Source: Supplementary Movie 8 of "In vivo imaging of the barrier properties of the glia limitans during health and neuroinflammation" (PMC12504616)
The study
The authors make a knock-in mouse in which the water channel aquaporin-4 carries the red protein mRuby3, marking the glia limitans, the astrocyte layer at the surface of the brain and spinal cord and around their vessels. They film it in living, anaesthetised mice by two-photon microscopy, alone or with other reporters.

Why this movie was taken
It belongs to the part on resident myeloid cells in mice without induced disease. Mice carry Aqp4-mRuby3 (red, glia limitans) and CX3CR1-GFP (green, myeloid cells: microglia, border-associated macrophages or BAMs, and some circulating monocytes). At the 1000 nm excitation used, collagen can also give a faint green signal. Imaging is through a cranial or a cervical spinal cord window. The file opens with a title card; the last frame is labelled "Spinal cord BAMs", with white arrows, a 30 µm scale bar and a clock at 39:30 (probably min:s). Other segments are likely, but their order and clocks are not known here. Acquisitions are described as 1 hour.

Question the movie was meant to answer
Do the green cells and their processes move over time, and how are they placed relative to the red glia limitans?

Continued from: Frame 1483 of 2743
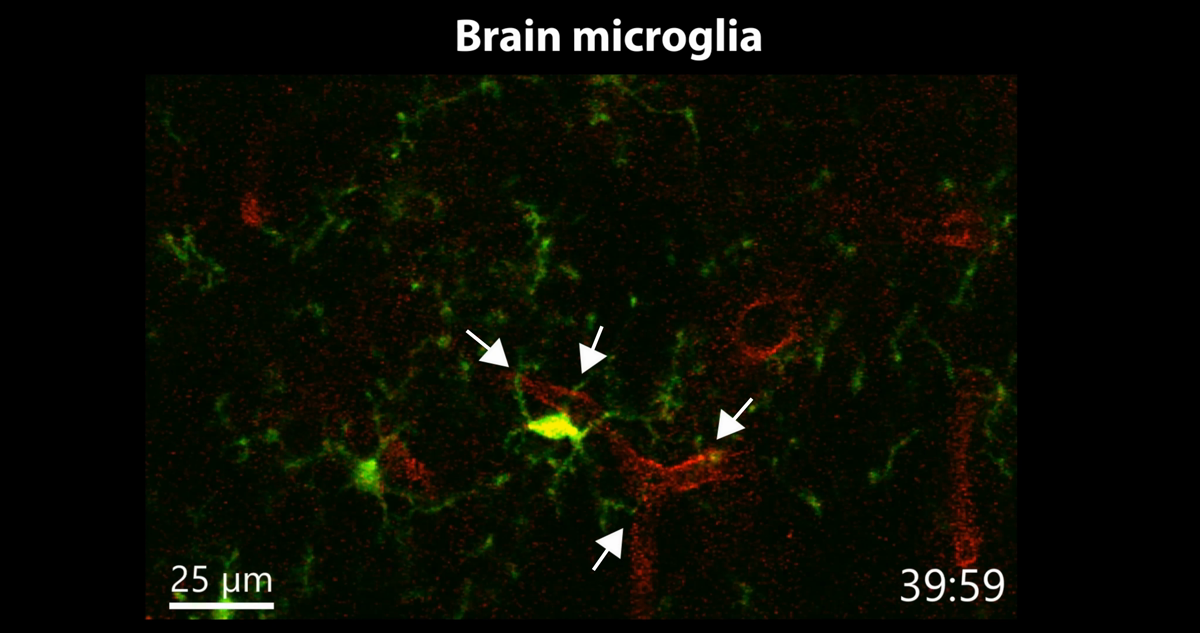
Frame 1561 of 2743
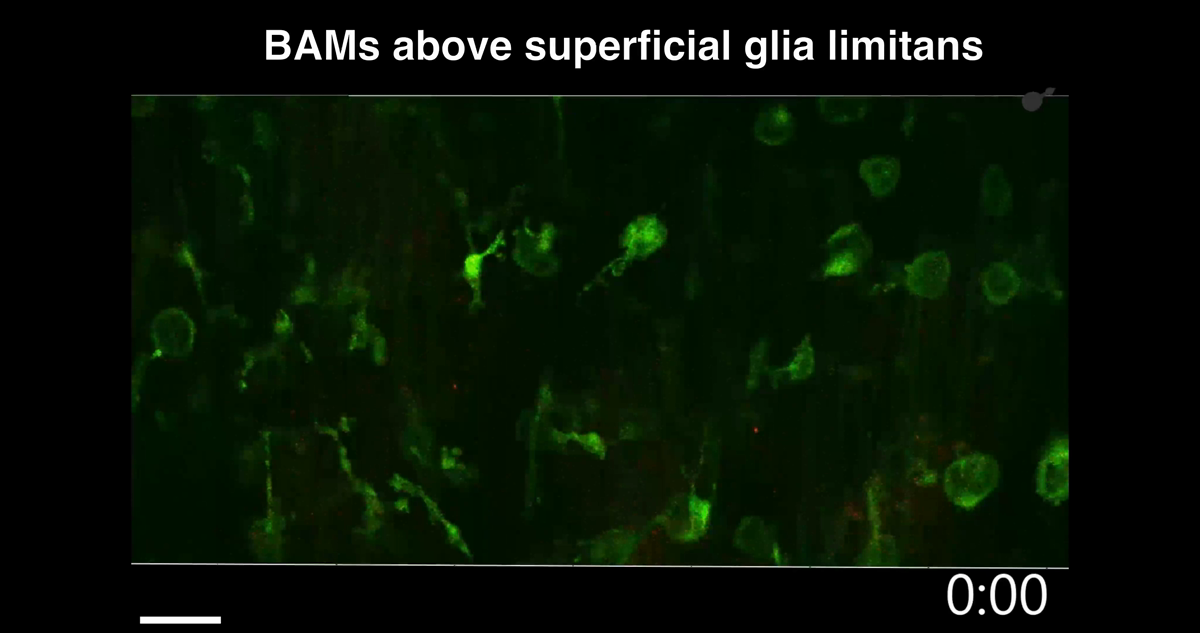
Border-associated macrophages now take the place of microglia: according to the title, this new recording looks above the superficial glia limitans, on the meningeal side of the barrier. It starts at 0:00, so nothing has changed from the earlier cells. Aqp4-mRuby3 is almost absent apart from faint patches, which fits a view outside the endfoot layer rather than a loss of AQP4, although the rendering may also hide signal below.

The CX3CR1-GFP cells lack the fine, repeatedly branched arbors of microglia. Some are elongated or carry one to three stout processes, a shape suited to sampling subpial fluid along a surface. Others are rounded with a bright rim and dim interior, perhaps macrophages containing large vacuoles, though rendering could also produce this look. Faint parallel streaks may be collagen.

This mix could reflect different activity states or simply different cells. Whether the processes move, or touch the endfeet beneath, needs later frames.

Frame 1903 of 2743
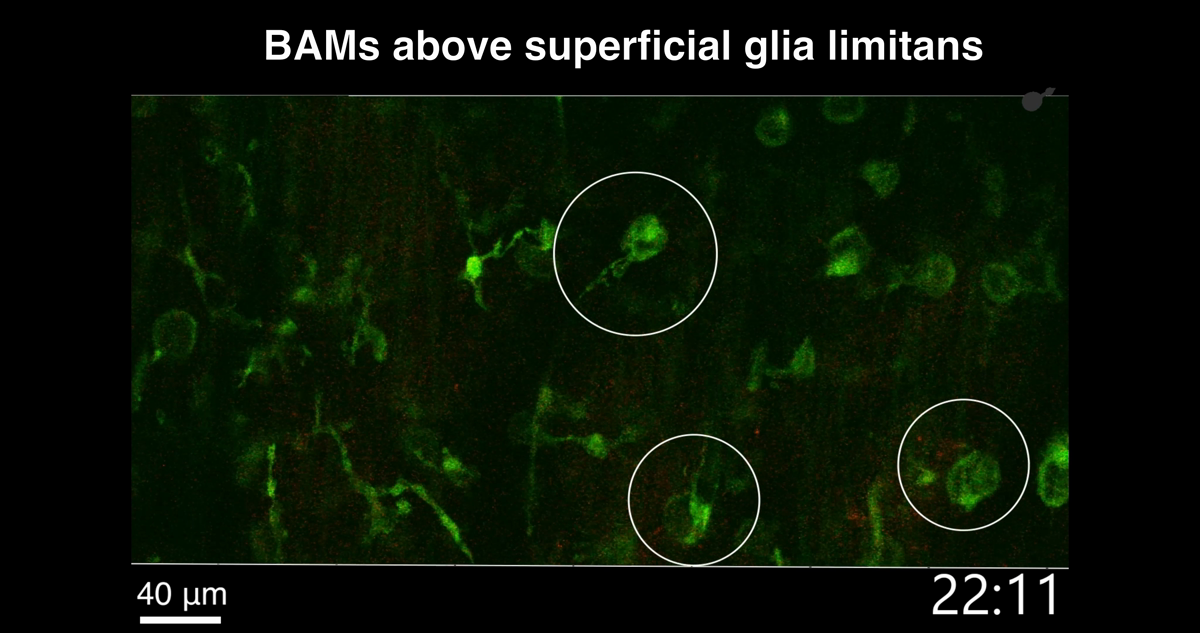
Border-associated macrophages hold their sites above the endfeet while some reshape their processes. Over 22 minutes all three circled somata stay in place. The upper one keeps its single trailing process, and the right one stays rounded beside the same patchy Aqp4-mRuby3 signal, probably endfeet close beneath, though projected overlap cannot prove contact.

The clearest remodelling is among the elongated, branched cells. A bright cell's short arm meets the hooked process of its rounded neighbour by about 6 minutes, closing a gap of roughly 10 µm between successive images, and the junction then persists. Two elongated cells touch repeatedly rather than once: a GFP-positive strand bridges them at about 14, 18 and 21 minutes and is broken or thin in between, which fits reversible contact better than fusion. One of this pair also sends out a new process from its far end, from about 9 µm at 12:40 to about 20 µm by 22 minutes. Local actin-driven extension is likely, though an oblique process entering the plane cannot be excluded; the neighbouring cells stay matched.

The bright rims and dim interiors persist in the rounded cells, so a passing rendering effect is less likely; large vacuoles remain a guess. These cells change little, suggesting that motility differs between macrophages.

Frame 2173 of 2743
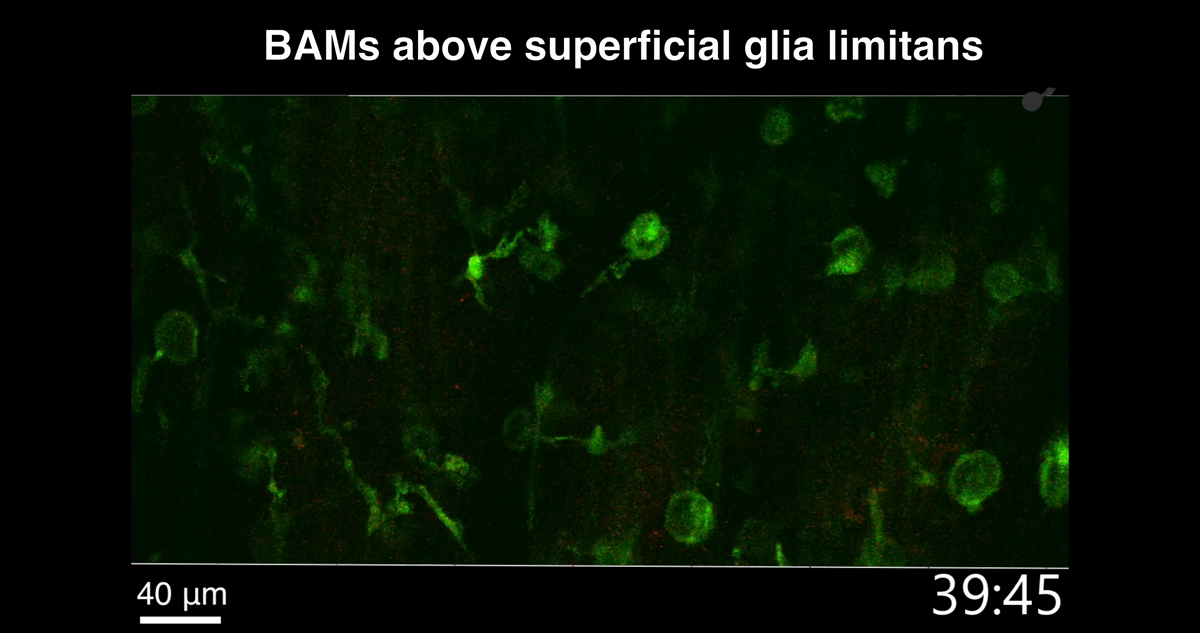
Border-associated macrophages stay at their posts above the glia limitans for another 17 minutes, with most of the change confined to processes. The main event is sustained outgrowth: the process begun by one elongated cell goes on advancing from about 20 to 40 µm, ending in a broad, faint tip. Its average since 12:40 is about 1.3 µm per minute, a plausible pace for actin-driven extension, while the cell's base and nearby cells stay matched. Aqp4-mRuby3 signal weakens over the same period, so slow depth drift may exaggerate the growth.

The upper circled cell keeps its trailing process, and the bright cell's arm still meets its rounded neighbour at 39:45, so some contacts last. The strand between the two elongated cells is broken for most of about 25 to 31 minutes, bridges them again near 33, and is largely interrupted at 39:45: the contact is made and broken several times.

At the lower circled site a bright elongated GFP element overlies a faint rounded cell until about 38 minutes, then gives way over two images to a rounded cell with a complete rim, still brighter on that side. Another rounded macrophage blurs at the same time, so a small depth shift separating two overlapping cells is more likely than a 20 µm retraction.

The right macrophage and its adjacent Aqp4-mRuby3 patches persist, consistent with a stable position near the endfeet.

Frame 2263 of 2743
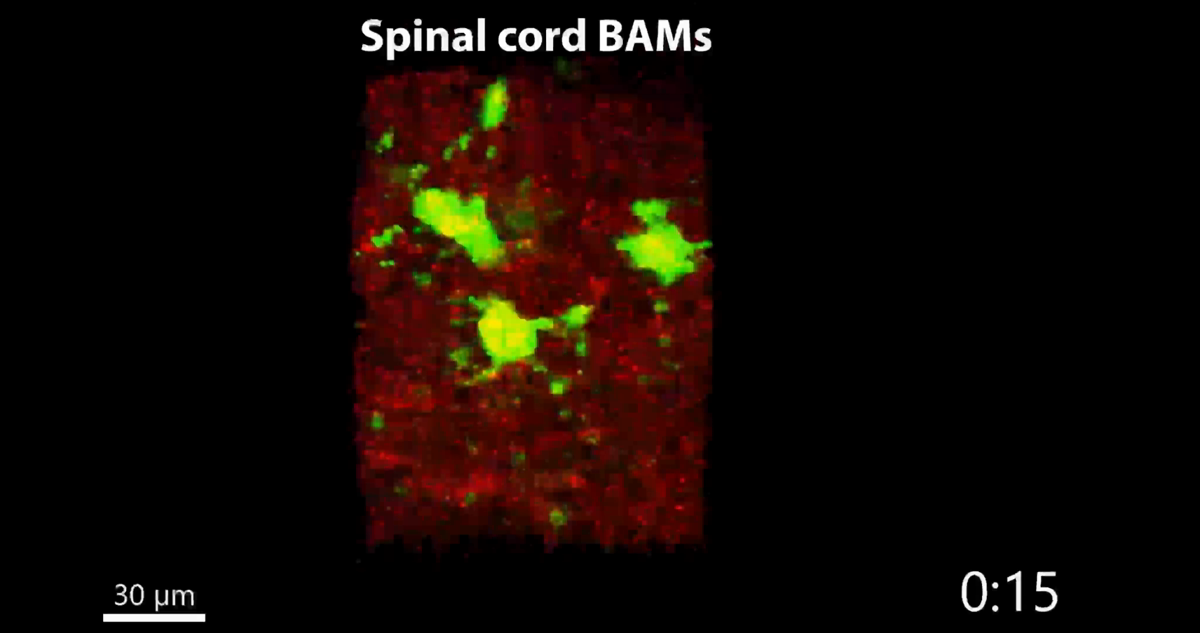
Border-associated macrophages of the spinal cord now appear against a field-wide layer of Aqp4-mRuby3, probably the superficial glia limitans seen face-on; compression smooths it here, so how continuous the endfeet are cannot be judged. This is a new recording at 0:15, so nothing has moved or changed from the brain cells, and the fuller mRuby3 signal cannot be read as more AQP4, because depth and rendering differ.

The macrophages vary in shape. One is a compact, elongated body about 30 µm long; two others have broader somata with several short arms. The central cell sends an arm toward a bulbous GFP-positive end roughly 20 µm away, a form suited to sampling fluid and the border surface locally. Smaller GFP spots nearby may be process tips or branches only partly captured.

mRuby3 overlaps the brightest cell bodies, but projection, GFP bleed-through or autofluorescent lysosomes could cause this, so neither contact nor uptake of AQP4 is shown. The multi-armed cells could resemble microglia just beneath the pia; the title's macrophage identity depends on depth, which this view does not resolve.

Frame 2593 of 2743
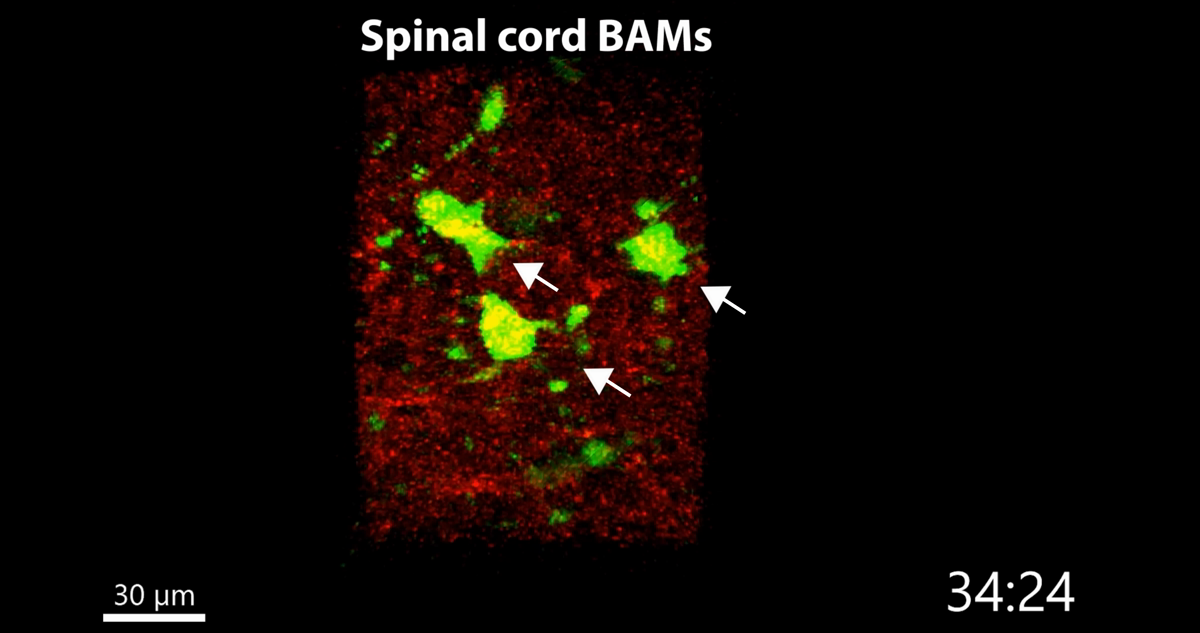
Spinal cord macrophages stay anchored at the border for 34 minutes and remodel only their edges. All three arrowed somata hold position against a stable Aqp4-mRuby3 pattern. The elongated cell's blunt lower end becomes a two-pronged foot by about 12 minutes and remains forked, probably through local actin-driven protrusion. The central cell keeps its arms until about 24 minutes; by 34:24 its left-hand arms cover roughly half their earlier area and the link to its right-hand bulb has faded to less than half its earlier strength. The bulb itself and the neighbouring macrophage keep their size, so local thinning is likelier than a general loss of signal, though a slight depth change of the thin arm remains possible. The strand to the lower spot, clear at first, is also thin or broken.

This slow change, without the arbor redrawing seen in the cortical microglia, favours macrophages, though depth is still unproven.

A faint GFP streak about 40 µm long comes and goes along one line, at about 2 and 7 minutes and again from about 21, so it probably lies at the edge of the imaged depth. From about 21 minutes a rounded body 8–10 µm across appears on it and brightens. It was not visible when the streak showed earlier, so a cell arriving along this path, a swelling process or a slow depth change are all possible.

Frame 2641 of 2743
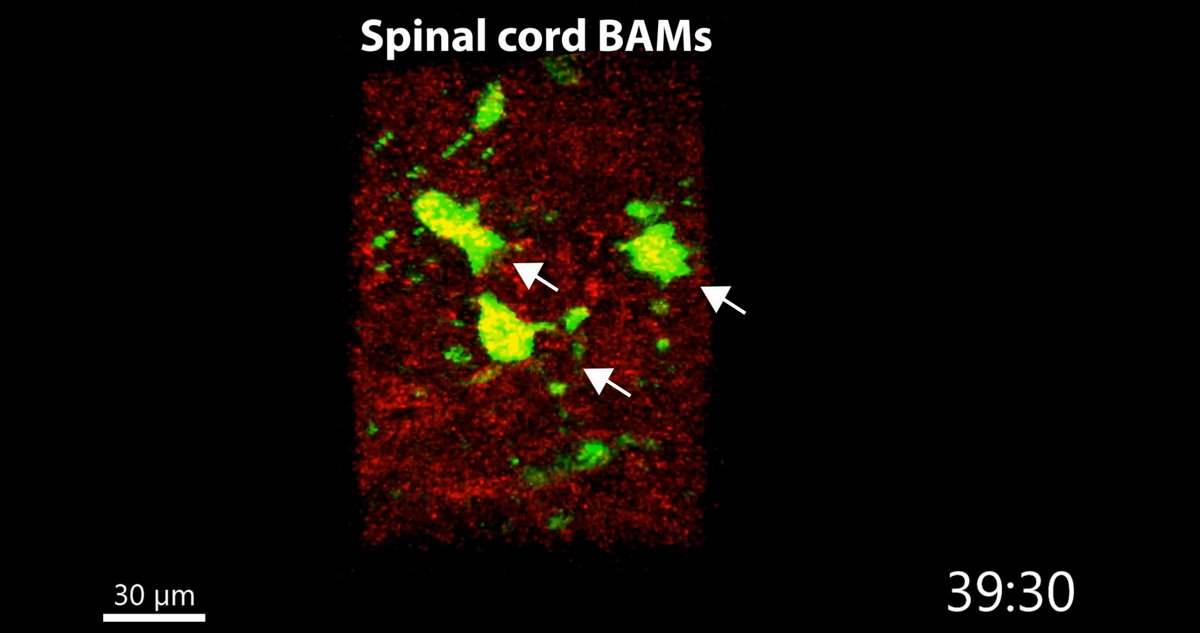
Spinal cord macrophages keep their posts for another five minutes, with no clear renewal of the lost links. All three arrowed somata stay in place and the elongated cell remains forked. The central cell's right arm looks straighter at about 36 minutes, but it reaches only about 7 µm from the soma edge, as at 34:24, and the gap to its bulbous GFP spot stays as dim through 39:30. The bulb keeps its place and size, so it may be a process tip joined by a strand too fine to resolve, or a fragment of another process; re-extension is not shown. Its left-hand spot remains separate.

The rounded GFP body on the streak stays where it was and remains bright, with faint fragments flanking it on both sides along the same line. It is not migrating through the field at this stage, which fits a cell or swelling lodged on an elongated structure; whether it arrived there or came into the imaged depth is still open.

The Aqp4-mRuby3 layer keeps its broad pattern, with no sign that these cells displace it.

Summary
Astrocyte endfeet, marked by Aqp4-mRuby3, form the border of the brain and spinal cord, with CX3CR1-GFP microglia on the parenchymal side and macrophages on the vascular or meningeal side. Four separate recordings, each with a new image about every 90 seconds, show resident cells that stay in place and remodel mainly their processes.

In the cortex (0:14–58:16), microglial somata and perivascular macrophages held their sites while microglial branches rearranged; the plane was steady to 34:18, shifted in depth at 34:47–38:46 and briefly near 42 minutes, and otherwise largely returned. In the closer view (0:09–39:59), one microglia kept four contact sites on capillary sheaths throughout, while an offshoot of its long branch reached the fork of a vessel for about ten minutes and then left.

Above the brain surface (0:00–39:45), macrophages stayed put. One process lengthened from about 9 to 40 µm, two cells joined at about 6 minutes and stayed joined, and a strand between two others was made and broken several times. In the spinal cord (0:15–39:30), three macrophages stayed anchored; one end forked by about 12 minutes, and the central cell's arms thinned after about 24 minutes without clear recovery. Local actin turnover probably drives these changes, though actin was not imaged.

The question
Largely answered for movement: processes move while somata stay. This is clearest for the microglia beside the capillary (frames 973–1483), where the vessels shift by less than about 0.2 µm. It also holds for macrophages at the brain surface (frames 1561–2173), some of which extend and reconnect processes at about a micrometre per minute, though slow depth drift may add to this. Spinal cord macrophages (frames 2263–2641) change least.

Placement is supported for microglia just outside the perivascular sheath and macrophages beside vessels. A companion recording from the same reporter mice, turned to show depth, puts macrophages above and microglia below the superficial glia limitans of the brain; in this movie itself the side occupied at the brain and spinal cord surfaces rests largely on the titles. Overlap cannot prove contact at optical resolution. Some contact sites last and others are visited briefly, but sampling or barrier support was not measured.

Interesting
First, one microglia held some capillary sites for forty minutes while another branch visited the same vessel for about ten. Adhesion may stabilise selected endfoot contacts. I am fairly confident of the persistence, not of adhesion. Faster three-dimensional imaging, P2Y12 or integrin blockade, and electron microscopy of the same sites would test it.

Second, GFP signal sat within a capillary for about 3–7 minutes, and within the ring-shaped vessel in one image near 9 minutes and in two near 28:30–31:30, shifting across the lumen. Monocytes may pause there, but overlapping microglial processes remain possible, so confidence is low to moderate. A plasma dye, or CCR2 reporter mice in which monocytes are separately labelled, imaged every few seconds, would distinguish them.

Third, rounded, rim-bright cells above the brain surface changed less than elongated neighbours, which grew processes and repeatedly touched one another. They could be vacuole-filled macrophages or a different activity state. I am confident of the shapes, fairly confident of the motility difference, and unsure of the cause. Unprojected stacks, CD206 and lysosomal labelling, and tracer uptake would test this.

